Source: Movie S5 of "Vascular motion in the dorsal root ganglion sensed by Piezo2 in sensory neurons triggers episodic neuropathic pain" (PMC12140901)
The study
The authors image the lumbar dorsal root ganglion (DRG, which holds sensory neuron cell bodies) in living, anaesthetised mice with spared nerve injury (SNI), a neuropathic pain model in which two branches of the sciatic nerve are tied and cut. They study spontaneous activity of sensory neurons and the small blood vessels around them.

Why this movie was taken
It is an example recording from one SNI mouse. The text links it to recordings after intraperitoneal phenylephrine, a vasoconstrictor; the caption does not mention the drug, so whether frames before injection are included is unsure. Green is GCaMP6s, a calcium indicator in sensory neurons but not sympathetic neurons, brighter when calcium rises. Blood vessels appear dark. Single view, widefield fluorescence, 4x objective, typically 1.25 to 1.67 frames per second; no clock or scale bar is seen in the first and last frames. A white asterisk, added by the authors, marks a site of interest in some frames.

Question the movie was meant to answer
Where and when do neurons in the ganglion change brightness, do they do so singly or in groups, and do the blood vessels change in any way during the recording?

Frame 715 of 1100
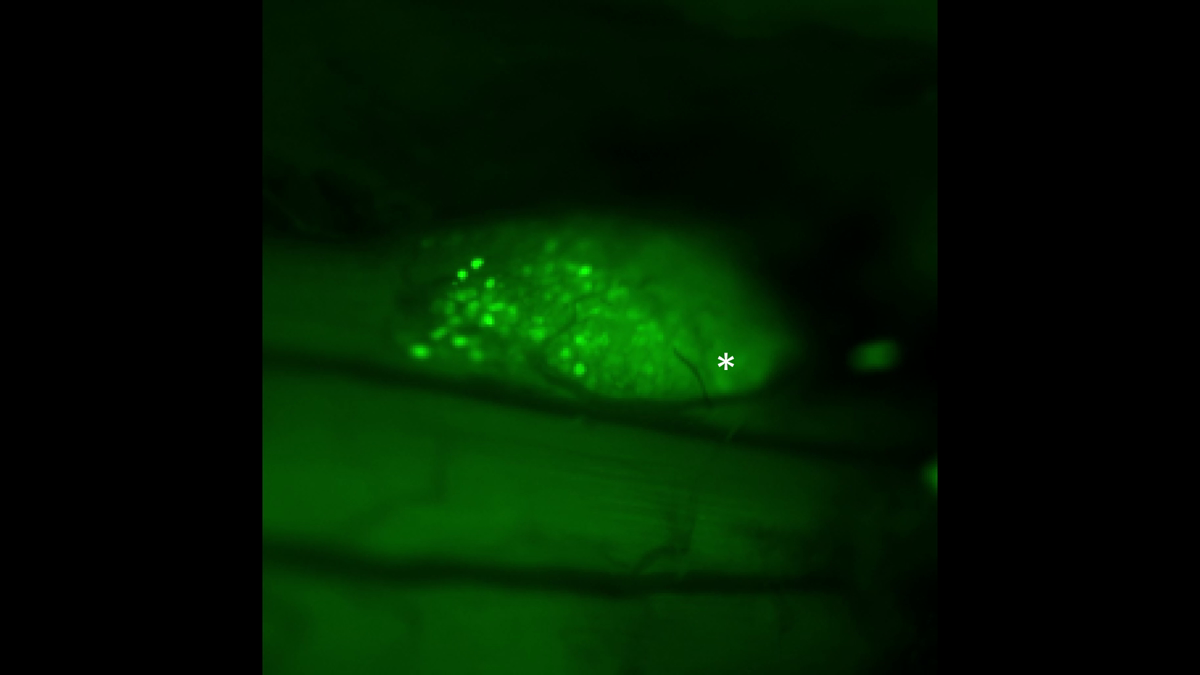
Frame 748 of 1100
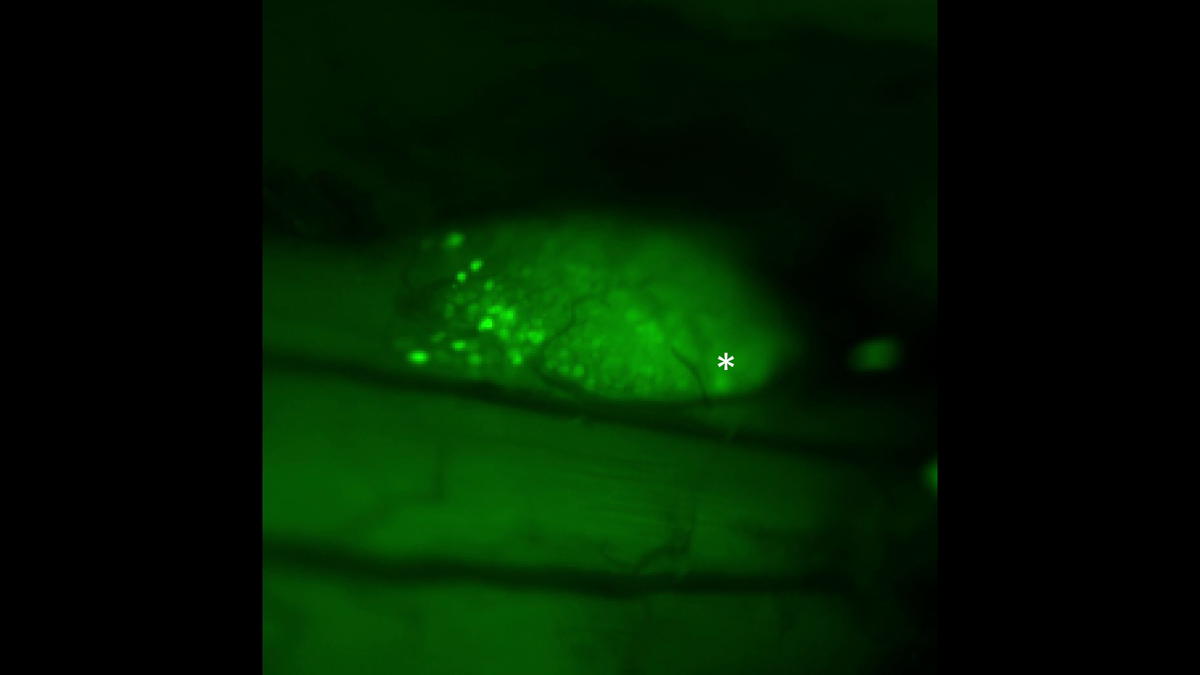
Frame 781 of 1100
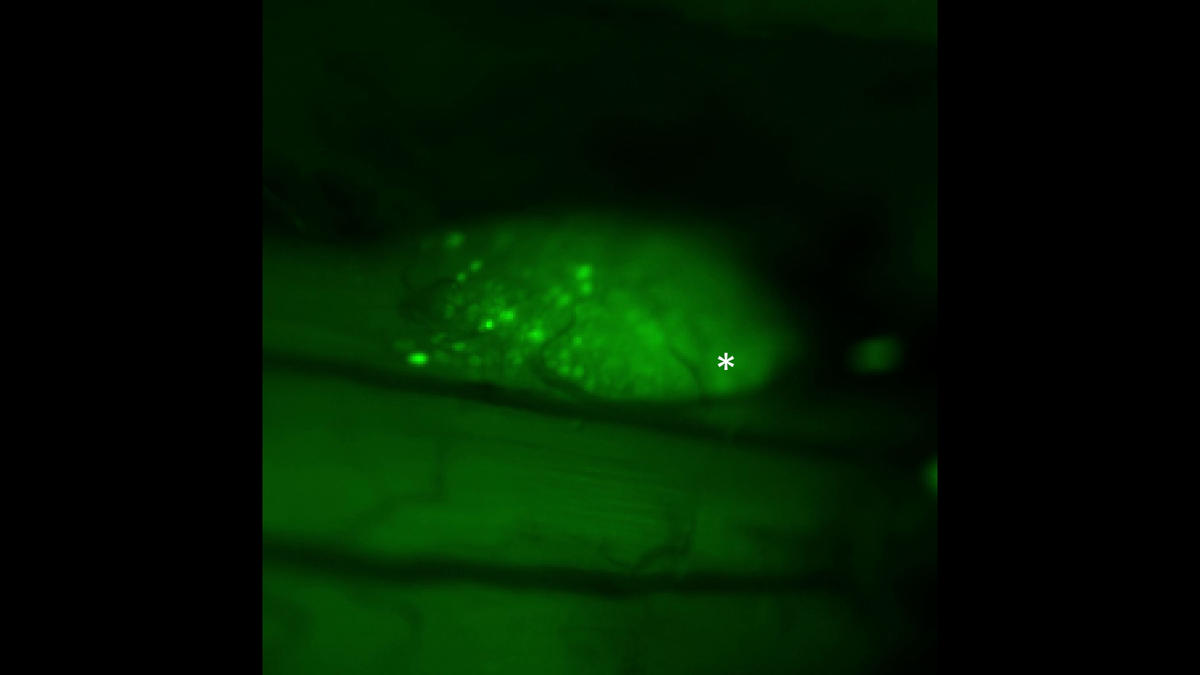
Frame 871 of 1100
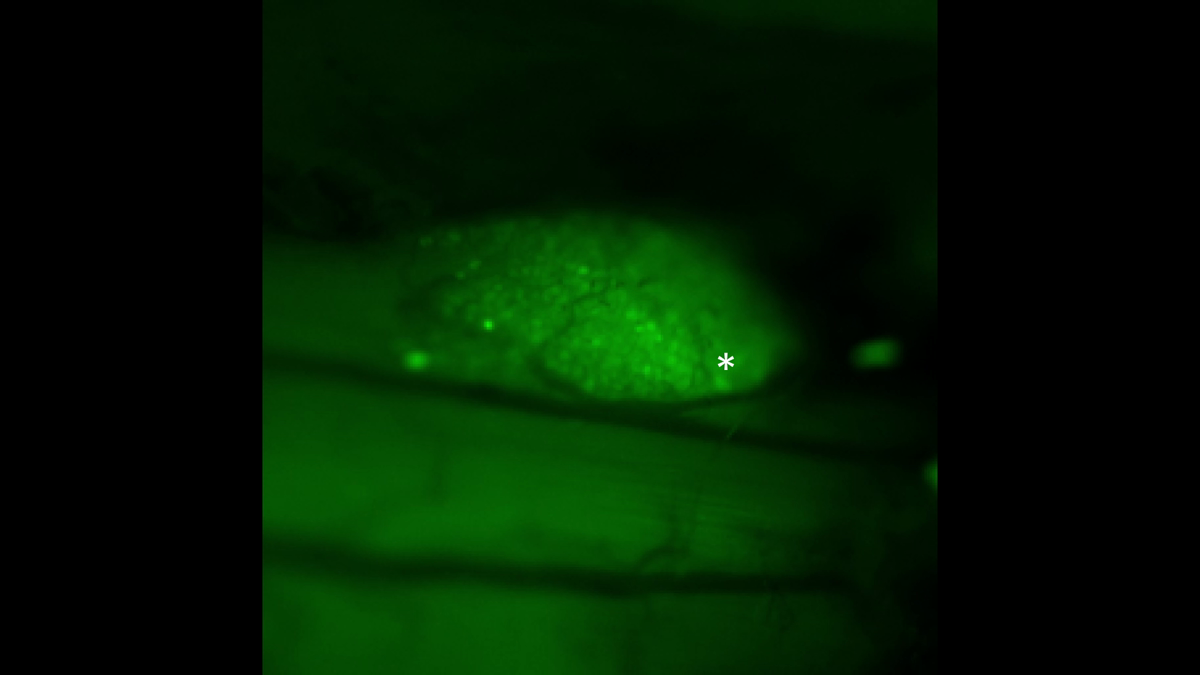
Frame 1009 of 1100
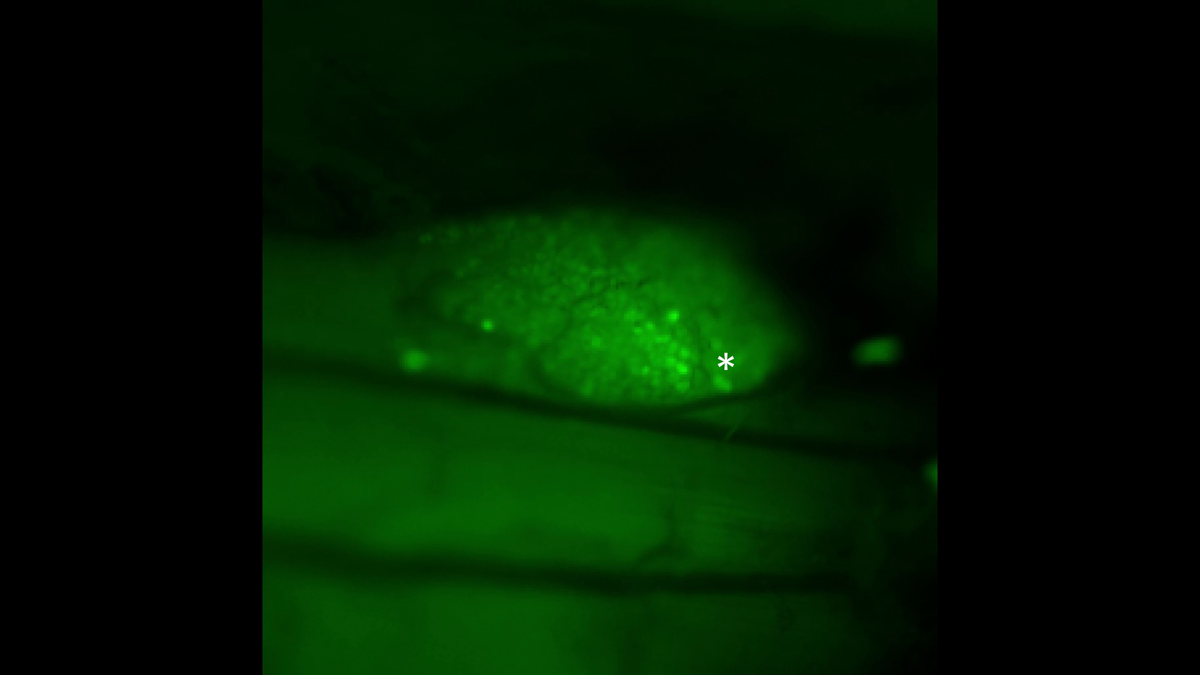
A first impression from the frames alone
A surface vessel withdraws or empties, and the neurons along its former course fire seconds later. Seen: the thin dark line is continuous at 816-831, bunched and shorter at 843-848, and gone by 859-871. The deeper forked vessel at the same site stays visible. Flanking somata begin to rise at about 873 and are intensely bright by 877-881. The line never returns. Known: Piezo2 is expressed in many sensory neurons, so a vessel pulling across somata could be a mechanical stimulus; loss of perfusion is another. Inference: its earlier abrupt movements make physical withdrawal at least as likely as emptying. That would make vessel motion, not only calibre, a candidate trigger of cluster firing. There is only one such loss, so causation is open.

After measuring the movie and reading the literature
A small ganglion vessel disappears, then nearby neurons fire
Once in this recording a thin dark line on a nerve-injured mouse's sensory ganglion shortens slightly, fades away, and about 13 to 19 seconds later seven measured neurons nearby light up; the authors already picture this as vessel movement before clustered firing, and one event cannot show that the vessel caused it.

What cannot be settled comes first. No plasma dye or intervention accompanies this event, so emptying against withdrawal, and cause against coincidence, stay untested; the association test that could be run did not reach significance.

The sequence is real. A thin dark line joined to the large lower vessel is lost once, and seven selected neurons beside it then fire. At 833-843 its tip shortens by about 7 of 62 px while its middle darkens. At 845-851 the tip stays put and contrast falls from 0.38 to 0.10 with no change of width. Mild blur overlaps the loss, but the line does not return with focus. Lamp-corrected onsets run from 873 to 887, 22-24 frames after the fade, or 13-19 s if no frames were dropped.

Both halves of the first reader's interpretation are weaker than stated. Withdrawal may explain the early shortening, yet the main loss looks like a blood column clearing. I favour emptying at about 60%. The event is also not the only vessel change: the line appeared at 213-217 and the same sites fired from 251.

Several measurements speak against coupling. Jumps at 497 and 549 gave no local burst (0 of 2). One of three local bursts, at 995, came with the line absent and no vessel change above the median score beforehand. Two of four line events were followed by firing, p=0.06, with events and window chosen after looking. An unbiased scan found other large image changes without firing, several of them focus shifts, and the 215 event was not among its highest peaks. The second and third bursts recruited the seven sites in nearly the same order (rho 0.91), although only the second followed a vessel loss; the first did not share that order. Distance from the line did not reliably predict onset.

No loss followed by firing was seen in the five other movies opened, though two were seen only as overviews. S7 has a line appearing about 50 frames before a cluster.

The source paper already shows this event: the Movie S5 caption describes vessel movement/displacement before firing, and Fig 2G shows the line present in panel 2 and gone with the cluster lit in panel 3. Its group data on poking and Piezo2 support the general mechanism, not this instance. Its legend gives 4-5 s, which differs from my lag. What is left is a refinement of description from one ganglion, so I score it low.

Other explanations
(1) Physical withdrawal or displacement pulling on somata: about 25% for the loss. For: tip shortening of 7 px at 833-843, bodily jumps at 497 and 549. Against: the final loss is a fade at fixed tip and width; 0 of those 2 jumps was followed by a local burst.
(2) Vessel leaving the focal plane: about 10%. For: mild blur overlaps the loss. Against: width does not grow as contrast falls, integrated deficit vanishes, no return on refocus.
(3) Coincidence, cluster recurring by itself under phenylephrine: about 45%. For: burst at 995 without the line; 'E2' and 'E3' bursts recruit the same sites in nearly the same order (rho 0.91, p=0.005, n=7), as an intrinsic ensemble would; p=0.06. Against: order in time after the single loss, and the pairing at 215/251.
(4) Shared upstream cause, such as pressure or drug: about 20%, inseparable here.
(5) Brief perfusion loss or hypoxia: about 5-10%. Against: firing also followed the line's appearance; clusters can be evoked ex vivo in oxygenated bath.
(6) Strand or surface clot, not a vessel: about 10%. For: free-looking tip and jumps. Against: joins the large vessel, changes contrast within a few frames.
(Items 1, 2 and 6 concern what the line does; 3-5 what triggers firing.)

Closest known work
PMC12140901 (source, opened): the same vessel, cluster and order, with Piezo2-sensed vessel motion proposed. Left over from my reading: fading in place after slight shortening, a longer lag, and uncoupled events; these are refinements. PMC1484470 (opened, passages): hypoxia made an isolated rat DRG neuron spontaneously active; relevant only to the perfusion rival. PMC6893869 (search opening only): Piezo2-marked arterial baroreceptors, another tissue. PMC3152901 (search opening only): sprouting sympathetic fibres and DRG neuron excitability.

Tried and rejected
Focus or drift as the whole cause of the loss: rejected. Lamp flicker as the cause of the soma rise: rejected. Early rise of the soma under the line: treated as unmasking. 'Local swelling': withdrawn, width constant. 'Tip does not retreat': corrected, it shortens 7 px before the fade. Nearest neurons fire first: not established; distance against onset rho is -0.05 (p=0.91), 0.69 (p=0.09) and 0.72 (p=0.07) in the three bursts. Same firing order each time: no between bursts 1 and 2 (rho 0.06, p=0.89), yes between 2 and 3. Unbiased vessel-change scan: responds to focus and to neuronal glow, so it cannot prove or exclude coupling. Texture-based focus measures were contaminated by active neurons or the asterisk. S7 fade at 853-901 as a counterexample: rejected, focus is lost. Line kymograph after 873: not used, neurons glow.

